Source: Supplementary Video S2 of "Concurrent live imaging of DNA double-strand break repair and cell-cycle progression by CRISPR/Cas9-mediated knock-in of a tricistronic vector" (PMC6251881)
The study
The authors use CRISPR/Cas9 to insert one construct encoding three fluorescent fusion proteins at the ROSA26 locus of NIH3T3 mouse fibroblasts, so that DNA double-strand breaks and cell-cycle status can be followed in the same living cells.

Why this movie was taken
It films cells carrying the R26KI-Focicle2 version after a single acute 4-Gy X-ray dose. Green is Ypet fused to the foci-forming region of mouse 53BP1, a protein that gathers at break sites; bright nuclear spots are read as foci. Red is mRuby3-hCdt1 and blue is mTagBFP2-hGmnn, the two FUCCI cell-cycle indicators (hCdt1 marks mainly G1 and is still present in early S; hGmnn marks S/G2/M). The view is a single merged panel, from a confocal microscope; the paper's time-lapses use 20× without z-projection, one image every 10 min for up to 150 frames (25 h), starting roughly 10-15 min after irradiation began. No clock or scale bar is seen in the supplied frames.

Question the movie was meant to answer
How do the 53BP1 foci and the cell-cycle indicators behave over time in irradiated cells, and is there any relation between them?

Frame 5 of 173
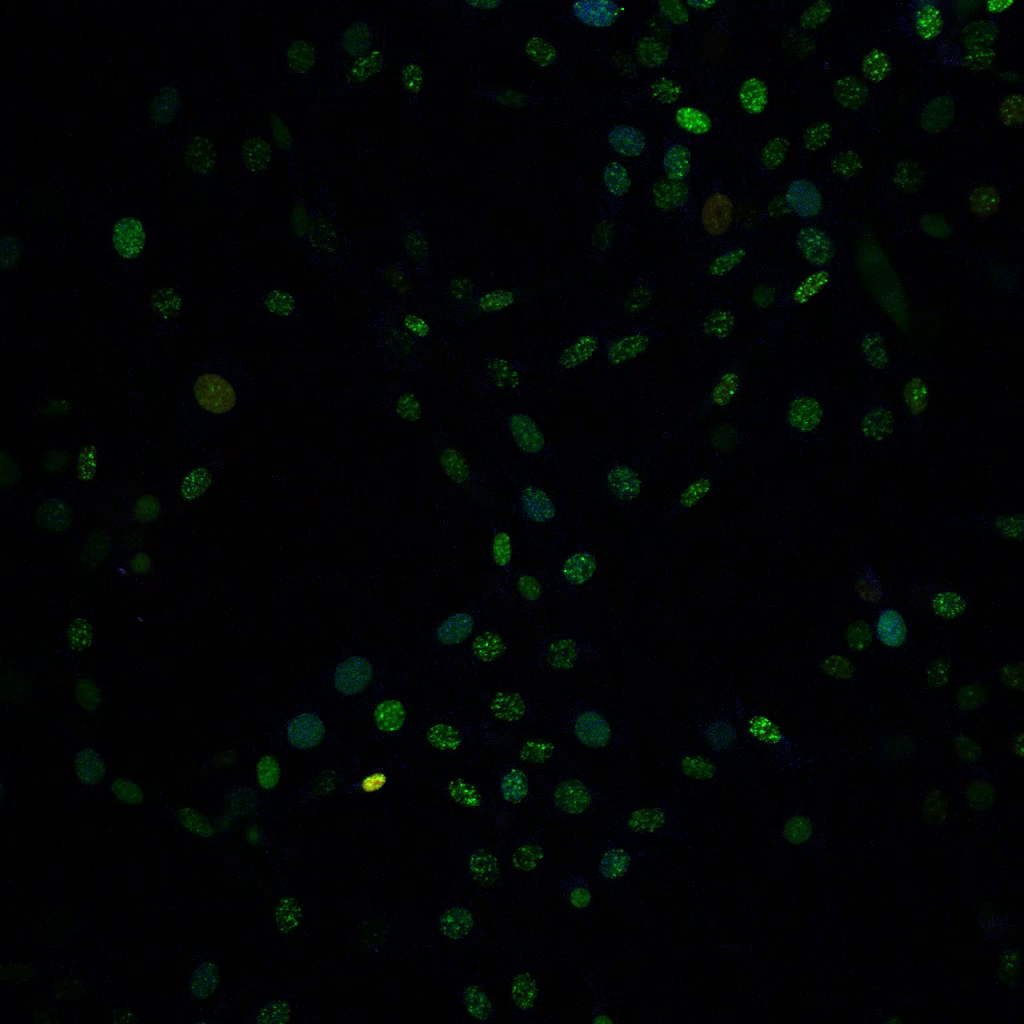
These mouse fibroblasts are about an hour or less past 4 Gy of X-rays, if the stated interval holds, and most have already mounted a break response: Ypet-53BP1 is gathered into many small spots scattered through the nucleus. From other work, ATM marks chromatin beside a double-strand break, and the ubiquitin and methyl marks there recruit 53BP1, which restrains end resection and favours end joining. A 4-Gy dose should make on the order of a hundred breaks per cell, so crowded foci are expected, and one optical plane undercounts them.

The FUCCI pair reports cycle position through timed destruction: hCdt1 is degraded from S phase, hGmnn from late mitosis through G1. Cells across the field are unsynchronised. A subset carries hGmnn, in nuclei about half again as large as the rest, as expected of S/G2, and their foci stand out less over a diffuse 53BP1 pool. Only a few nuclei have strong hCdt1, and two large ones are nearly smooth. Many focus-bearing nuclei show little of either indicator, perhaps early G1 cells or weak reporter signal, so their phase is uncertain.

One smooth hGmnn-positive cell at lower left has just spilled its nuclear signal into the cell body and is giving way to a small 53BP1-rich, hGmnn-poor nucleus, so it is dividing. It was probably already committed to mitosis when irradiated.

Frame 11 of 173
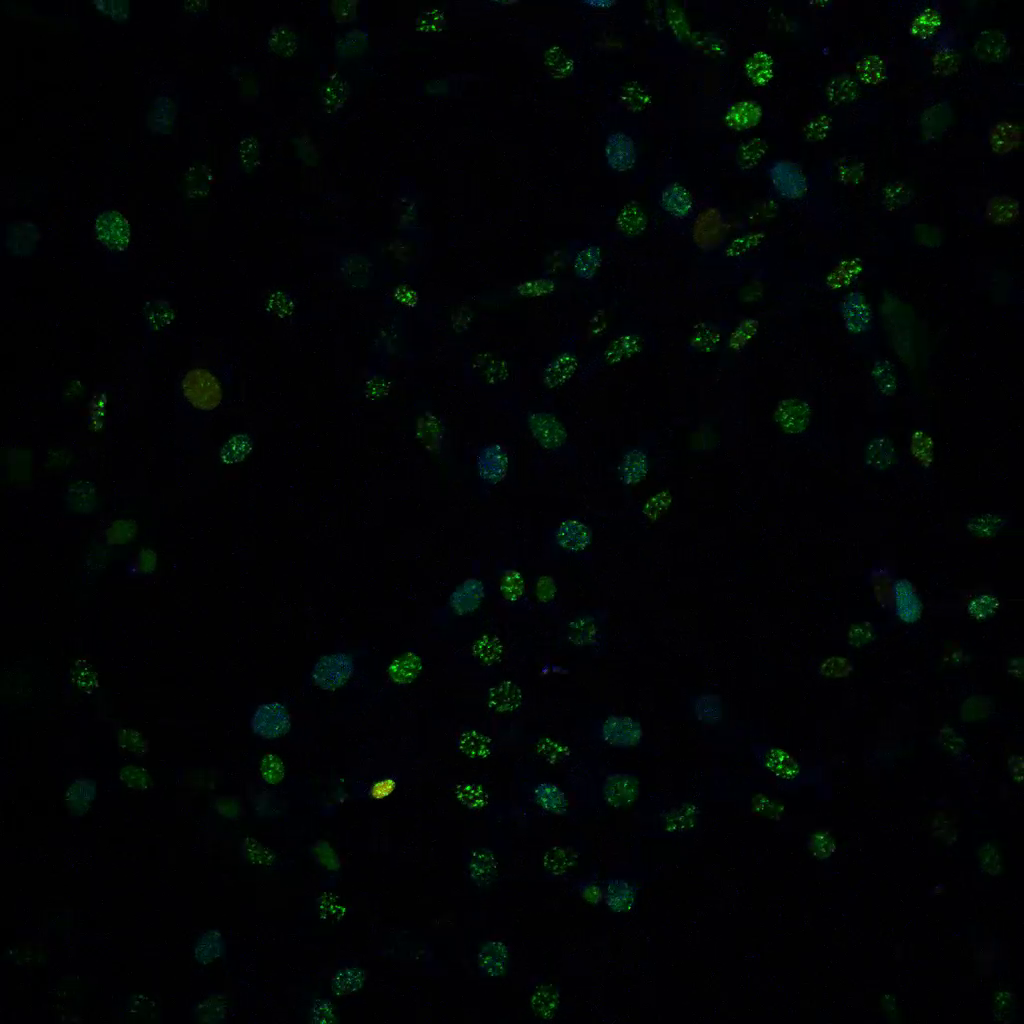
Over most of an hour, the break response matures more than it clears. In many nuclei Ypet-53BP1 now stands out as crisper spots over a darker nucleoplasm, and one nucleus in the central group goes from mostly diffuse to clearly spotted. Because the spots stay bright while the pool around them fades, uniform bleaching is a poor explanation, though small focal shifts could contribute. Probably more 53BP1 is held on marked chromatin as those domains spread, while neighbouring foci merge and quickly repaired breaks drop out; one plane cannot separate these.

Several hGmnn-bearing nuclei that looked finely speckled now show distinct foci too, so S/G2 cells are also recruiting 53BP1, perhaps more slowly or more weakly. The two large hCdt1-positive nuclei remain comparatively smooth.

The cell that was dividing at lower left completes it: two small, hGmnn-poor nuclei part, and the clearer one stays almost smooth for 53BP1 beside heavily spotted neighbours. From other work, 53BP1 is kept off breaks during mitosis (PMC4270212), so this daughter may have missed the first recruitment. I see no other cell enter mitosis, which fits a checkpoint delay that spares cells already committed.

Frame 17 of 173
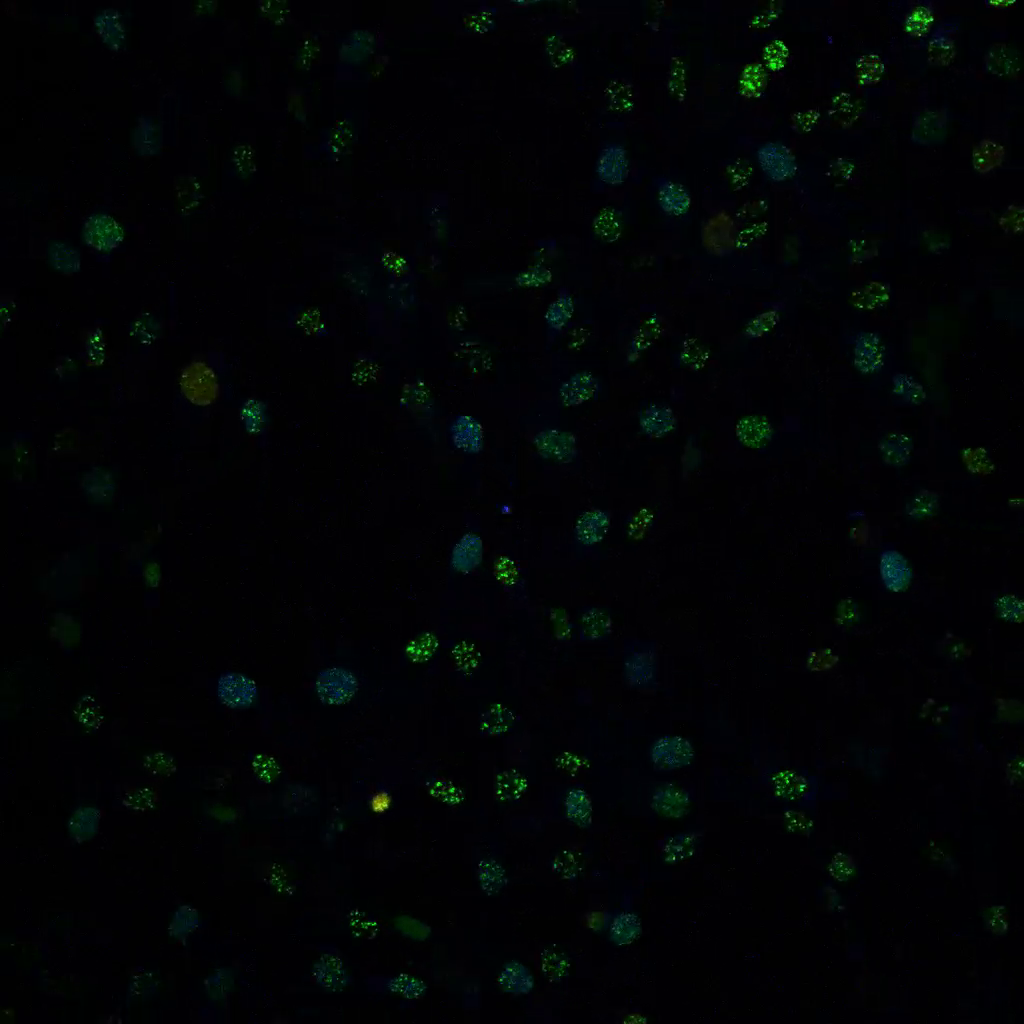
The break response is now consolidating. Under an hour on, many nuclei that carry little hGmnn hold fewer, larger and better separated 53BP1 foci over a darker nucleoplasm, most clearly in the central and lower group. This fits quickly repaired breaks dropping out while slower ones keep accumulating 53BP1 or cluster together, although a single plane cannot tell loss from merging.

Several large hGmnn-positive nuclei now show discrete but finer foci, strengthening the idea that S/G2 cells recruit 53BP1 too. In other cells, 53BP1 is recruited poorly to damaged replicated chromatin (PMC8046418), partly because it carries less of the H4K20 dimethyl mark, which may explain the weaker spots. The large isolated hCdt1-positive nucleus also shows a few spots, so it is no longer smooth.

The focus-bearing nucleus just above the central group already carried hGmnn and keeps accumulating it, so S phase or G2 is proceeding there with unrepaired breaks. I see no further cell enter mitosis, consistent with a G2 delay.

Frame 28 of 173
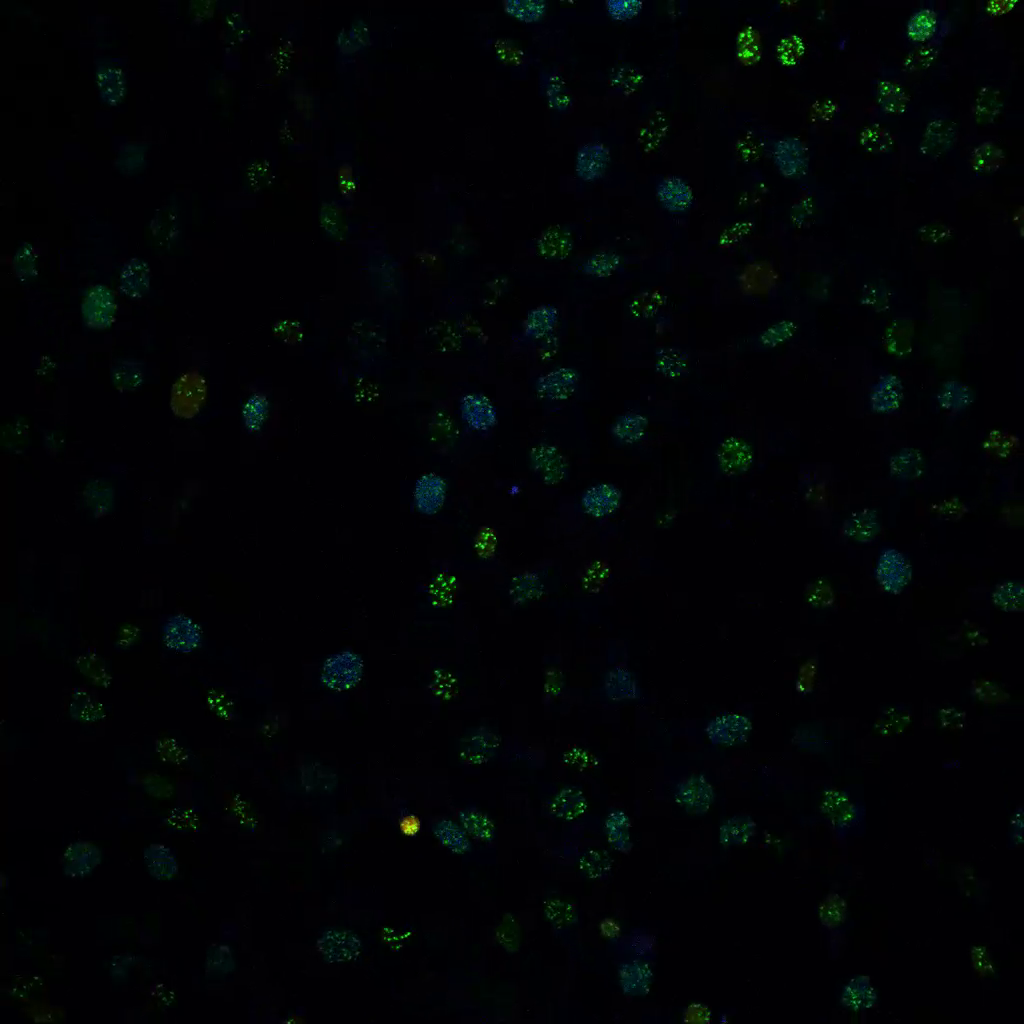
A further hour and a half on, about 4 h after irradiation at the stated interval, the S/G2 cells now show a clearer break response. The large hGmnn-positive nucleus left of centre goes from nearly smooth to finely speckled, and the pair to its lower left hold sharper 53BP1 spots over a dimmer nucleoplasm. Their diffuse pool has probably moved onto persistent break sites, although focus may add to the change.

Low-hGmnn cells keep consolidating. The two spotted neighbours below centre retain fewer, separated foci, consistent with rapid repair leaving slower, perhaps heterochromatic, breaks. The large hCdt1-positive nucleus also keeps several discrete spots.

A few focus-bearing nuclei look richer in hGmnn. The bright one near the upper right gains it by more than half while its faint hCdt1 falls, the switch expected at S-phase entry, and it does so with damage. In other cells, the G1 block needs 4-6 h to close and until then only slows S-phase entry (PMC3171706).

I can follow no division, so a G2 delay remains plausible; close pairs arise by migration.

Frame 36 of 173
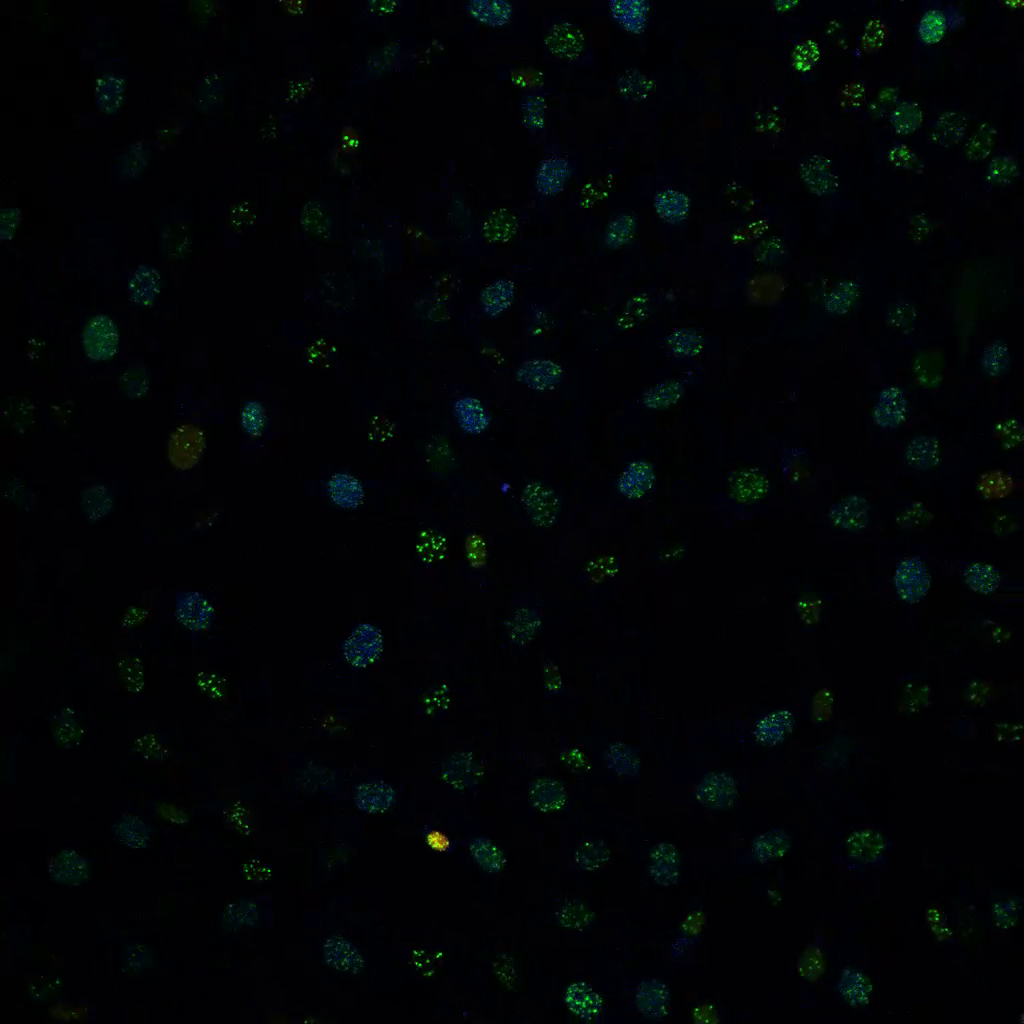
The damaged population is drawing apart into two cell-cycle states. Among S/G2 cells, hGmnn is holding or building: the focus-bearing nucleus just right of centre gains it gradually, as does the one that slides past the small compact hCdt1-bright cell and moves off. APC/C-driven destruction therefore stays off in these cells, and with no division visible, they are probably progressing through S or delayed in G2. They keep many fine 53BP1 foci, so breaks or their chromatin marks persist.

Some low-hGmnn cells with coarse foci now show modest diffuse hCdt1, clearest in one of the two heavily spotted neighbours near centre. This supports the tentative G1 assignment; a p53-p21 block could let hCdt1 accumulate. The large hCdt1-positive nucleus on the left keeps only a few spots, but its neighbours' coarse foci clear little, as expected for slowly repaired breaks. The other hCdt1-rich nucleus, near the right edge, migrated in rather than switching state.

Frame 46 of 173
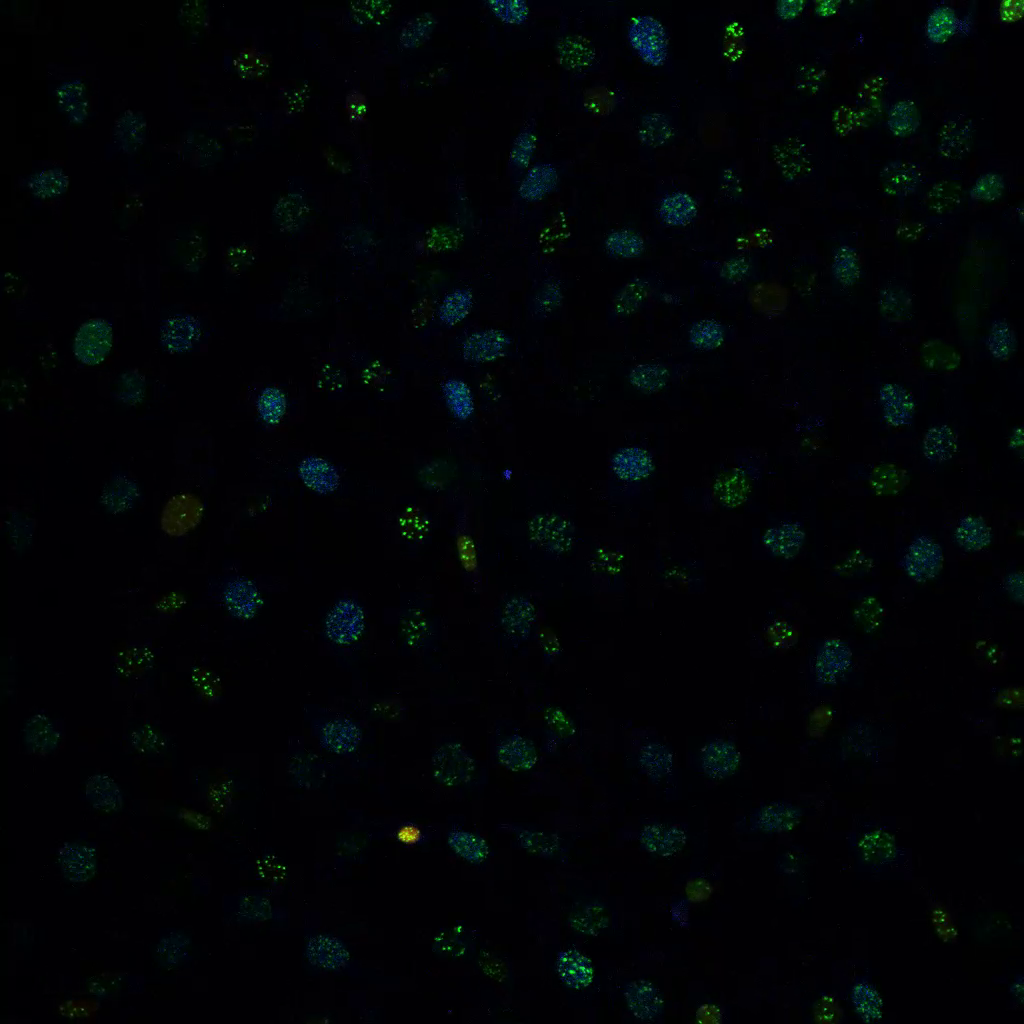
The damaged cells now mostly hold their cell-cycle positions while repair slows. Over about 1.3 h at the stated interval, the large hGmnn-rich nuclei left of and below centre keep both the indicator and many 53BP1 foci, with no visible mitosis or loss of hGmnn. That strengthens the case for a G2 delay, probably ATM/ATR-Chk signalling restraining Cdk1, although slow S phase remains possible.

The two spotted neighbours near centre differ. One keeps numerous coarse foci with little hCdt1, while the other holds diffuse hCdt1 and fewer foci, so clearance varies between presumed G1 cells. A third cell, migrating up below them, goes from coarse, bright foci to dimmer ones, perhaps through repair, though focus could contribute.

One focus-bearing nucleus below centre gradually looks richer in hGmnn, suggesting S-phase entry despite persistent breaks. The large hCdt1-positive nucleus at left still carries only a few foci, which fits a low residual break load.

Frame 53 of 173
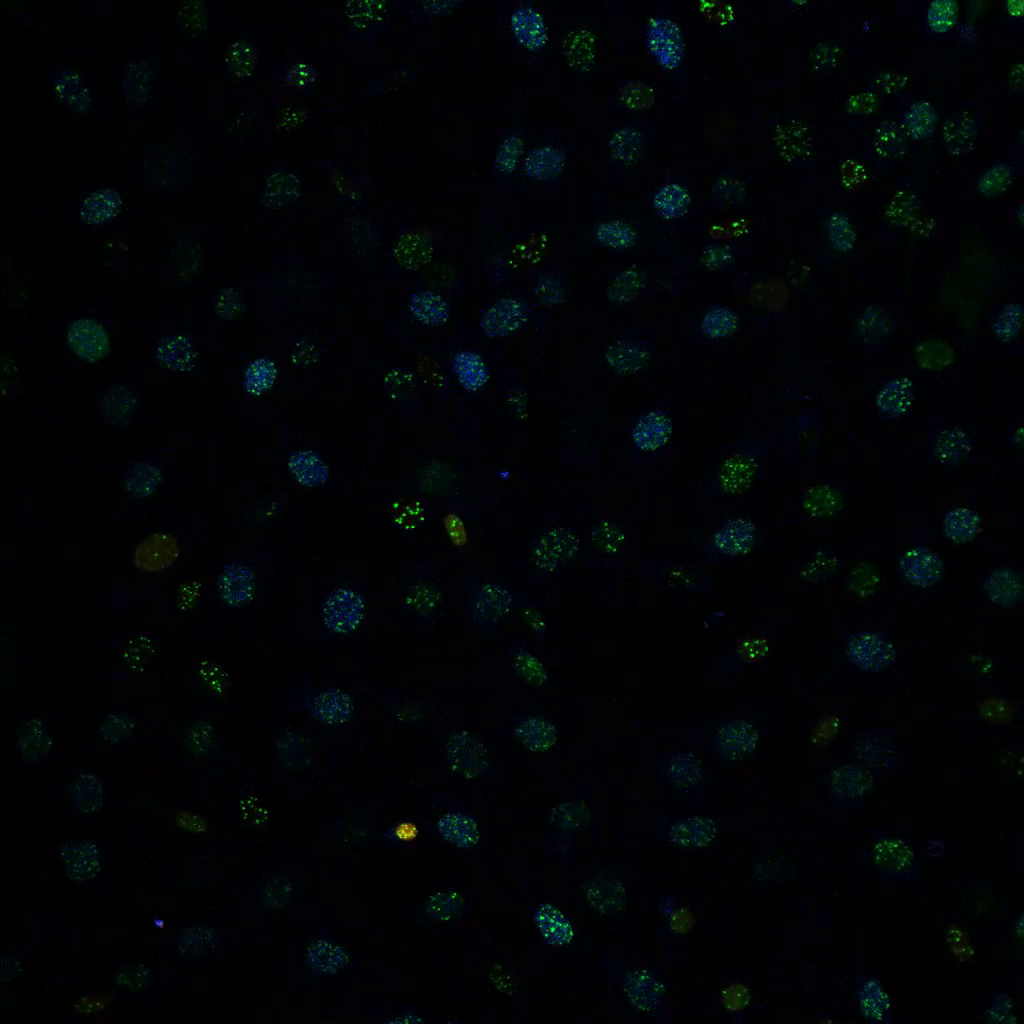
Break clearance is now uneven even among low-hGmnn cells, while the S/G2 cells stay put. Over about an hour, the two separate spotted cells just up and left of centre go from bright, crisp 53BP1 foci to dimmer ones as they migrate. The small nucleus right of the central group likewise softens, its foci now sitting over more visible diffuse 53BP1. Repair would do this, because 53BP1 is released as the histone marks at rejoined breaks are erased, though focal drift in a single plane could mimic it.

The coarse-focus cell at centre barely changes, and its hCdt1-positive neighbour keeps a couple of foci. Cells sharing a low-hGmnn state therefore retain different break loads, so cycle position alone does not seem to set persistence; differences in initial damage or chromatin context probably contribute.

The hGmnn-rich nuclei keep both indicator and foci. I can follow no mitosis or hGmnn loss, so the delay still appears to hold.

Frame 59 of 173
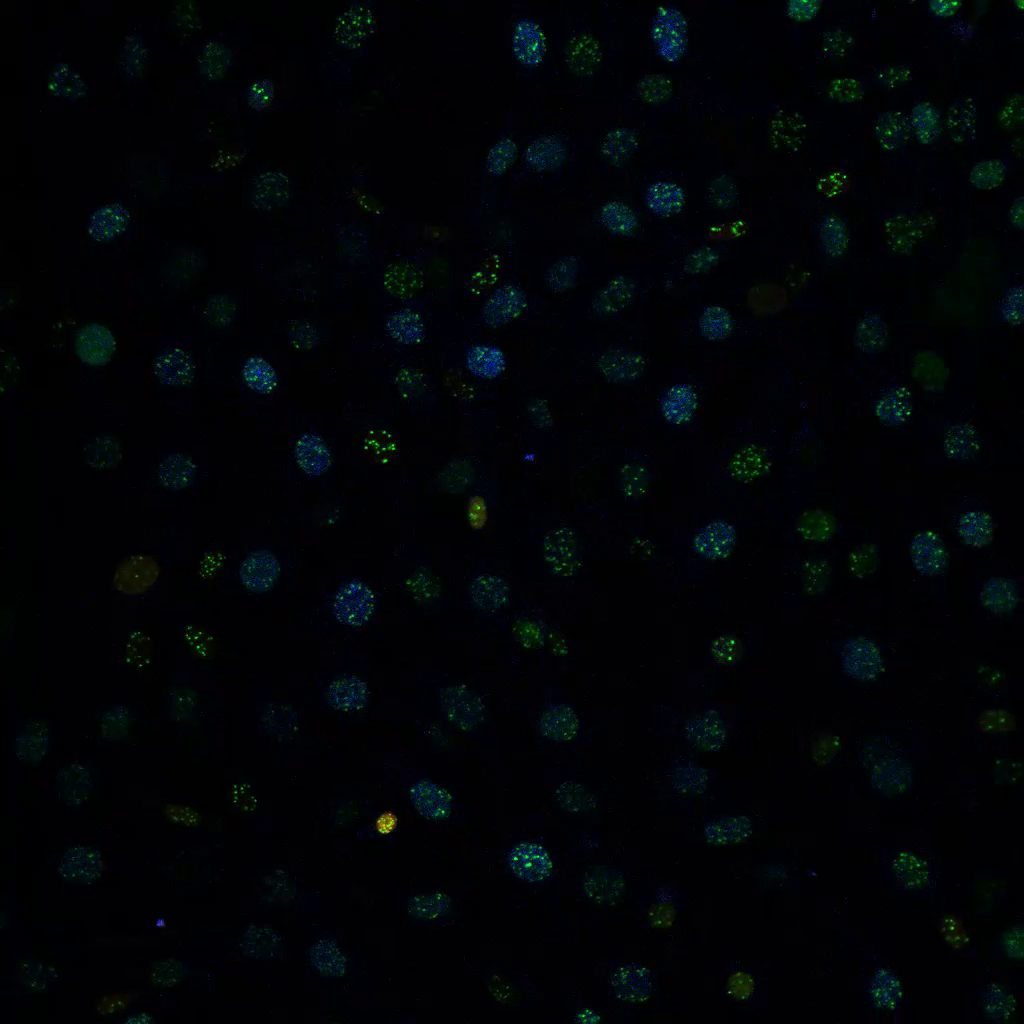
The checkpoint delay is holding about 8.5 h after irradiation, while 53BP1 keeps consolidating on persistent breaks. The bright hGmnn-positive nucleus at lower centre rounds up slightly and keeps its hGmnn, and its foci now include a few large, intense ones. Coarse foci are therefore not confined to low-hGmnn cells. Those breaks have probably clustered or kept accumulating 53BP1, though nuclear turning through the focal plane could contribute.

Near the upper left, a small nucleus with a few strong foci now shows clearer hGmnn, and the focus-bearing cell at lower centre-left may be gaining it too. Both probably are entering S phase with residual damage, as a leaky G1 block would allow.

The coarse-focus cell at centre migrates away from its hCdt1-positive neighbour with its foci intact. Below, two low-hGmnn cells come together by migration, not division. About 150 nuclei are in view, no more than at the start, while hGmnn-bright ones have risen about threefold. In the study's companion film, where few nuclei carry crowded foci, nuclei rise by over 40% in the same time. Damaged cells here are therefore entering or completing S phase but not dividing, which strengthens the case for G2 arrest.

